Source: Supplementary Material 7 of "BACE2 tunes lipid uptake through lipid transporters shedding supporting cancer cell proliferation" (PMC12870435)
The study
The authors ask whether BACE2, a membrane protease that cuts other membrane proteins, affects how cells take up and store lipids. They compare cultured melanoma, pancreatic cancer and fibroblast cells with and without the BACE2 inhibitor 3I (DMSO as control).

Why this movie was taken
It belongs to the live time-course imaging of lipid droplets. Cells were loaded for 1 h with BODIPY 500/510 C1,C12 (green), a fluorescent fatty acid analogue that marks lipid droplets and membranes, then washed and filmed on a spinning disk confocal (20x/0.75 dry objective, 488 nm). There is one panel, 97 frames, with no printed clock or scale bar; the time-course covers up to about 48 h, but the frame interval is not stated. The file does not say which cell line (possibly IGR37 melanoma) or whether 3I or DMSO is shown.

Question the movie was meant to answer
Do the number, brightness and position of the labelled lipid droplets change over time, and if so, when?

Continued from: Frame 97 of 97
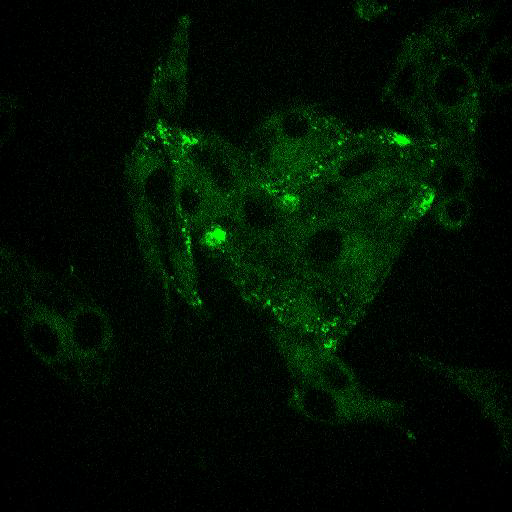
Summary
These cells take up BODIPY C12 and hold it as droplets plus a diffuse membrane pool. From other work, acyl-CoA is built into triglyceride or phospholipid, and lipases or lipophagy release it later. If 97 frames span 48 h, each is about 30 min. At the start, puncta sit beside nuclei and along margins, with two very dense patches. By frame 27 (about 13 h), dense stores lie mostly along the central cluster's borders. They then split, spread into beads and regather repeatedly, as in the left border's ragged chain at frame 76 (about 37 h) and its compact knot at frame 97. This fits many grouped droplets, probably moved by motors and squeezed by migrating neighbours, better than single fused bodies. Meanwhile the droplet-bright signal falls to about half, although a few dense stores persist to the end. The isolated cell goes from one nucleus to two between frames 21 and 22 (about 10 h), and the elongated cell below the cluster probably divided between frames 76 and 82 (about 37 to 41 h), although complete separation was never secure in either.

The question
Largely answered for this one field. Position changes throughout, without one switch point: compare frames 1, 27, 51, 76 and 97. Bright droplet signal falls from the start: by about a fifth by frame 9 (about 4 h), little more until frame 27, then to about three fifths by frame 55 (about 27 h) and about half from frame 66 (about 32 h). Separate bright spots drop from about 200 to 120, though clumps count as one. Diffuse label per cell area does not fall, so uniform bleaching cannot explain the difference; transfer from droplets to membranes would. Focus, cells entering the field and division also contribute, and saturation in dense stores hides part of their dimming, although the saturated area itself shrinks by two thirds. My repeated argument against depletion therefore holds only against complete loss. In the companion movie (Supplementary Material 8), bright signal falls faster, by about 60% by mid-movie, while diffuse label rises. Neither file names its condition and that field is more crowded, so nothing follows yet about BACE2.

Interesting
First, dense stores favour the cluster's outer borders and contacts while reversibly splitting. Cells may tether droplets at the cortex, or crowded nuclei may push them there. I am confident of the pattern, not the cause. Nocodazole or blebbistatin, with membrane and microtubule markers and z-stacks, would separate these.

Second, neighbours differ: cluster cells keep bright stores while the isolated cell and much of the upper-right group end mainly diffuse. The isolated cell regained puncta around frames 41 to 59 before losing nearly all, and one bright body sat at or beyond its outline at frames 78 to 81, so focus and shedding may both matter; melanoma cells can release droplet-filled bodies (PMC10799373). Contact might favour storage, or cells might differ in lipase activity. Confidence is moderate. Single-cell tracking in three dimensions at varied density, with and without an ATGL inhibitor, would test it.

Third, the isolated cell shows two nuclear shadows in one outline from about frame 24, and the probable daughters below the cluster also finish side by side. Cytokinesis may sometimes fail. A dark cleft around frames 55 to 61 argues for two pressed cells, while unbroken label between the nuclei from about frame 84 argues for one. Confidence is low to moderate for the isolated cell and low for the pair. Nuclear and membrane reporters would settle it and show how droplets are partitioned.

